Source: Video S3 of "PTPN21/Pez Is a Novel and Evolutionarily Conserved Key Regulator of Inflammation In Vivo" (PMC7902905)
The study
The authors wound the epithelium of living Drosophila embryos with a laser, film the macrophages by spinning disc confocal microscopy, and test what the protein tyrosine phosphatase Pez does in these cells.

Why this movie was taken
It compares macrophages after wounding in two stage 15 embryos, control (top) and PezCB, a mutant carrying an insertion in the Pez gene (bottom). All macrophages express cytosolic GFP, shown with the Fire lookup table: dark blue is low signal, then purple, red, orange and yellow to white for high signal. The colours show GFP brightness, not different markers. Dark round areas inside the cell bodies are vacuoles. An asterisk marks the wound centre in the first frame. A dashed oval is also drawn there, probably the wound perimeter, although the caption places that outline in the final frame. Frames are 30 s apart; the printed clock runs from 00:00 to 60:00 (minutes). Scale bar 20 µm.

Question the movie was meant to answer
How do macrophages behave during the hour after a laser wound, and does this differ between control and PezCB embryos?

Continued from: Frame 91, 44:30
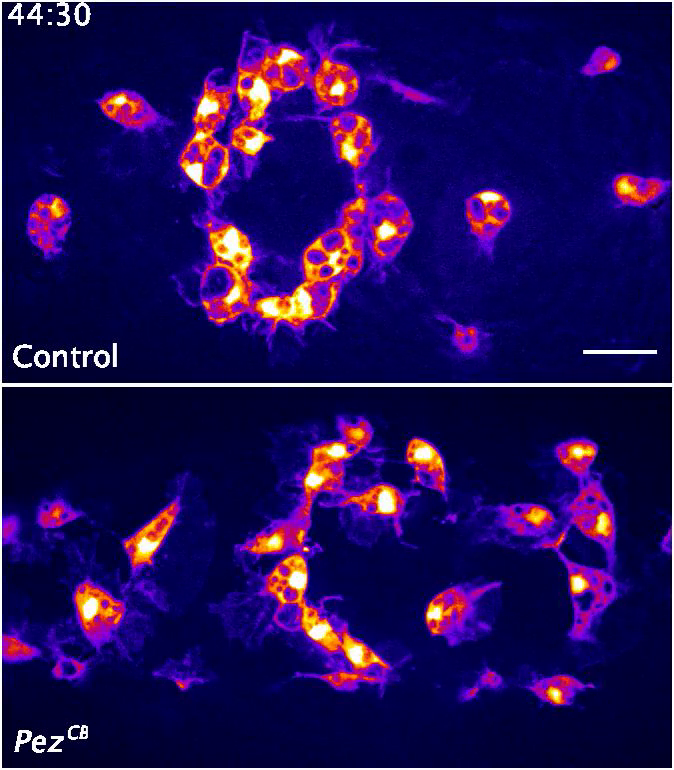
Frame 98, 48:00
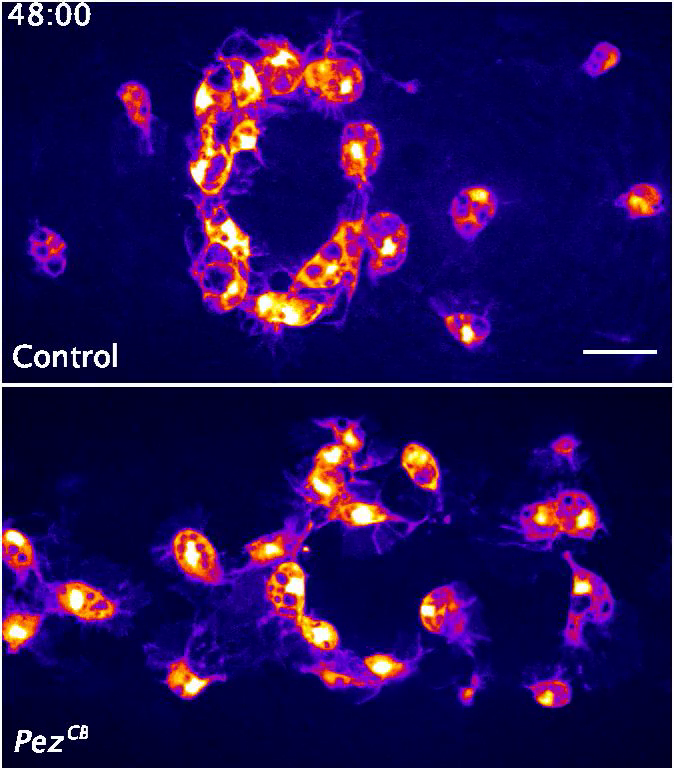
Control macrophages are now maintaining their ring more than recruiting to it, which again favours retention at the edge. The centre stays clear. Two cells on one flank pack together, while thin strands still link the cells across a looser stretch. An isolated cell creeps about 4 µm woundward, but another swings its process away from the ring and a distant one moves alongside, so outside cells respond weakly. Near the ring, a macrophage extends a long woundward process and then withdraws it. A new hollow loop at the edge is probably further engulfment.

PezCB macrophages show clear approach: the elongated cell shortens, turns and moves about 14 µm woundward, mostly from 45:30, until its lamella meets processes from the arc. The arc's end cell pulls from its neighbour and slides about 8 µm along the margin, extending the arc. Opposite, linked cells split into separate groups, and the vacuolated cell still protrudes outward. Approach without normal Pez weakens the case for a simple recruitment failure; coherence of the margin group still differs.

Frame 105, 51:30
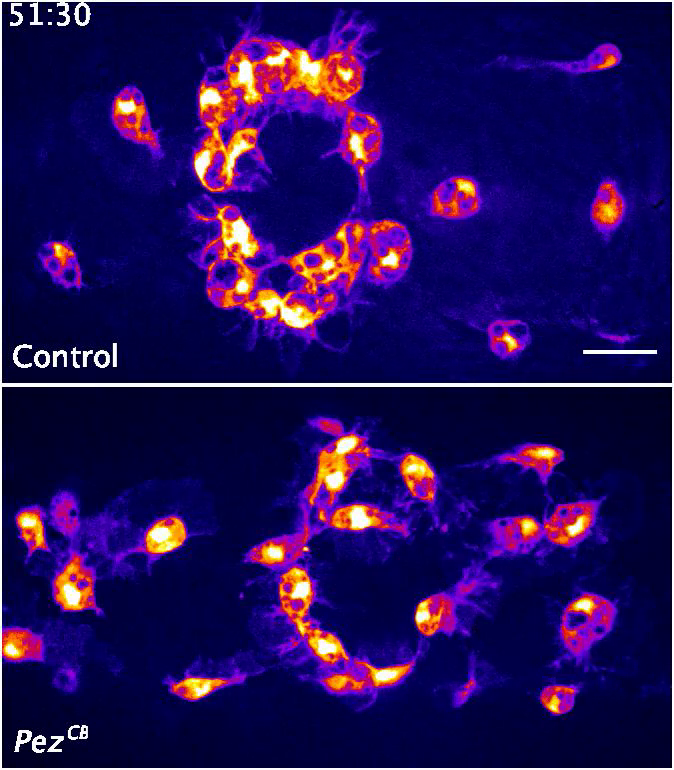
Attachment within the control ring is dynamic, and retention at the wound edge does not need an unbroken ring. From about 49:30 the thin strands across its loosest flank give way, and the cells on each side pack into their own groups but stay at the margin. One group fringes its wound-facing edge with fine processes, yet no body enters the centre. Outside cells still respond unevenly: a distant one moves about 10 µm woundward and the nearest about 5 µm, another moves 11 µm outward, and a fourth extends a long woundward process without advancing.

In PezCB, contact again ends in departure. A macrophage touching the arc's outward lamella thins its link, rounds up by 50:30, then moves about 9 µm outward, spreading lamella toward a distal group; the arc's lamella shrinks. Another outside cell sends a long process to the arc, but its body stays put. The arc's end cell now links thinly to the vacuolated cell, so contacts form, but retention still seems weaker.

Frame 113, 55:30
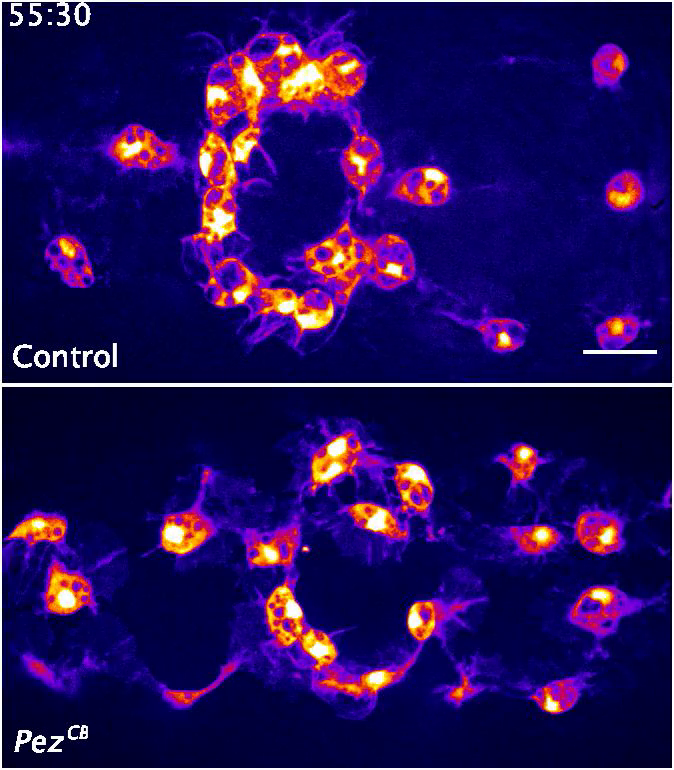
Control macrophages restore their ring while its nearest outside neighbours approach, so attraction and edge retention still operate late in the hour. One cell leaves the lower group, moves about 7 µm along the margin and closes the gap by 53:00, exchanging one contact for another without leaving the edge. The nearest outside cells on opposite flanks end about 6 µm and 8 µm closer to the wound, again fitting an attractant, and a lower one extends a long process toward the ring. Farther away, one cell withdraws its long process and rounds up, while another moves slightly outward.

PezCB cells keep contact but lose cohesion: the link between upper and lower arc segments thins until the upper cell rounds up apart, while other arc cells spread broad lamellae away from the wound. Several margin cells nevertheless lie stretched along the edge, so orientation to it is not lost. One outside macrophage moves about 6 µm woundward, stretching and breaking its rear tether as it touches the arc, but two on the other side drift outward. Sensing thus seems at least partly intact; cohesion at the margin is probably weaker, though one embryo per genotype cannot establish that.

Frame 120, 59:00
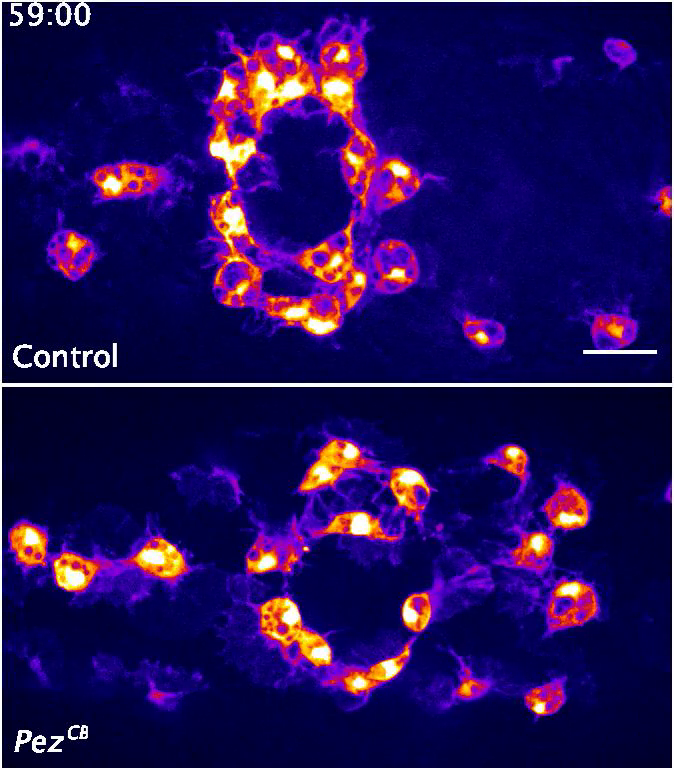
Control macrophages end the hour still recruiting to and retaining cells at the wound edge. The nearest outside neighbour on one flank crawls about 8 µm woundward, touching the ring by about 57:30. One cell separates within the upper group and stretches a process along the margin, while lower cells link through a strand across their wound-facing side. These taut contours suggest tension or adhesion along the ring, though neither is measured. Response stays uneven: the outside neighbour opposite backs off slightly and a distant cell leaves view.

PezCB macrophages also approach: four outside cells on one flank end about 3-7 µm closer, so the outward drift there was not sustained. Several margin cells remain elongated along the edge. An outside cell on the other flank turns outward and meets another through lamellae by 59:00. Roughly ten cells line this wound, against about sixteen in control, despite more starting in view. That fits reduced accumulation with motility preserved, but cannot separate weaker sensing from poorer retention.

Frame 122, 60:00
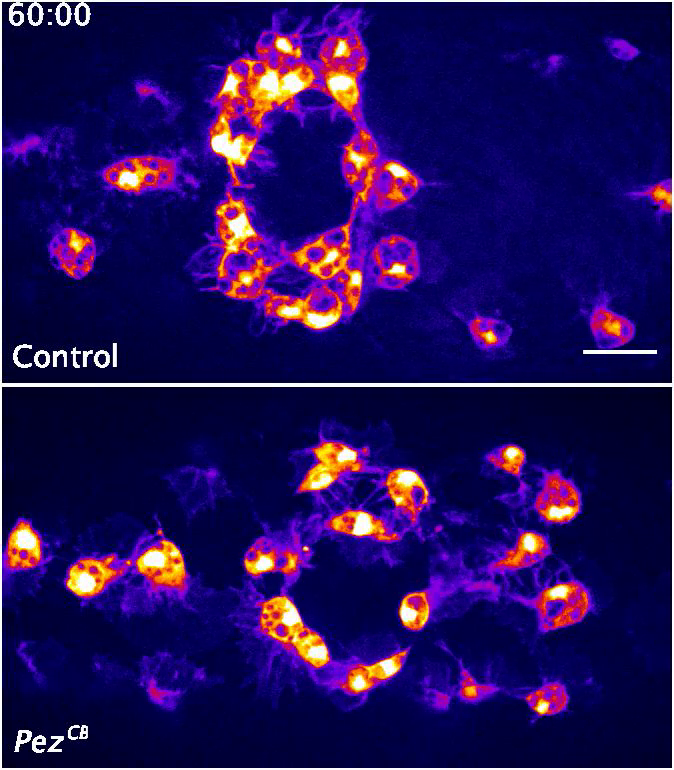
Control macrophages end the hour held around the wound margin, with attachments still turning over. The thin strand between the upper and lower cells on one flank gives way by 60:00 and the lower cell shifts back about 3 µm, but both stay at the edge, so retention again does not need an unbroken ring. The outside neighbour that had backed off advances about 4 µm woundward, suggesting that a cue persists.

PezCB macrophages also keep responding: on one flank, outside cells creep about 2-3 µm closer, one stretching a process woundward. On the other, the bridge between two outside cells thins to a beaded thread, while the rear cell moves about 3 µm woundward. Arc cells still spread ribbed lamellae outward, and one draws in the tip reaching toward its margin neighbour.

Overall, PezCB cells move and can approach, yet fewer line the wound. Weaker sensing or poorer retention could each explain this, and one embryo per genotype cannot decide.

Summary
Macrophages crawl beneath the wounded epithelium on actin-driven protrusions, balancing a probable wound attractant against contact with one another. About five control cells and three PezCB cells start at the margin. Until about 16:00 both embryos mainly rearrange contacts, yet both margins fill to a similar extent, some cells probably by rising into focus. Control cells then approach intermittently (21:30-24:30), form dense groups by 35:00 and a nearly continuous ring between 44:30 and 48:00. GFP-covered area at the margin roughly triples over the hour, levelling off only near 51:30. The ring's attachments break and reform, yet its members mostly stay at the edge and leave the centre empty.

PezCB cells move as readily: in both embryos typical speeds are about 1.0-1.4 µm/min, with runs near 5 µm/min. They exchange partners, spread lamellae away from the wound and sometimes approach it (36:30-41:00, 45:30-48:00, 55:30-60:00). Their margin roughly doubles its covered area by about 25:00, then changes little. About 11 cells line each wound at 32:00; by 60:00 PezCB still has a sparse, broken ring of about ten, against about sixteen in control.

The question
The movie answers this partly. In control, macrophages keep gathering through most of the hour and hold the wound edge. In PezCB, accumulation starts at a similar pace but stalls after about 25:00, although more cells were in view at the start; comparing 16:00, 32:00, 48:00 and 60:00 shows this best. The deficit is not a general loss of motility. Weaker sensing, lower persistence or poorer retention all remain possible; in other work, Src42A mutant macrophages also crawl at normal speed yet ignore wounds (PMC4503800), so a sensing defect would have precedent. More control cells began at the margin, focal depth changes which cells are visible, and there is one embryo per genotype. A companion movie strengthens the link to Pez: wounds in a second mutant, Pez2, also stay sparsely lined, while re-expressing full-length Pez in macrophages brings a dense crowd by 30 minutes. Tracks and replicates are still needed to separate sensing from retention.

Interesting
1. Margin macrophages round into smooth, bright bodies by 08:00 in control, and one PezCB cell near the wound does too; the control pair has regained processes or irregular outlines by 35:00. This could be reversible laser or osmotic stress, or temporary loss of adhesion. The rounding is clear, its cause unknown. Calcium and actin reporters, with graded laser power, could test it.

2. Thin-rimmed hollow pockets appear in both genotypes from about 20:00. One in control becomes an 8 µm vacuole by 38:00, and one in PezCB a vacuole of about 5 µm by 36:30. Uptake therefore seems to survive without normal Pez while accumulation falters. Naive macrophages that have never eaten a corpse show a similar split: they ignore distant wounds yet engulf debris beside them (PMC4912690). Phagocytosis and macropinocytosis are unseparated here; labelled epithelial debris, a fluid dye and a PIP3 reporter would distinguish them.

3. PezCB vacuoles look slightly smaller at 00:00. Corpse uptake primes fly macrophages to respond to wounds (PMC4912690), so poor prior uptake could in principle weaken recruitment. It is an unlikely explanation, because the study reports no significant defect in vacuole number in Pez mutants. Measuring vacuole size, and Draper levels, before wounding would settle whether priming is normal.

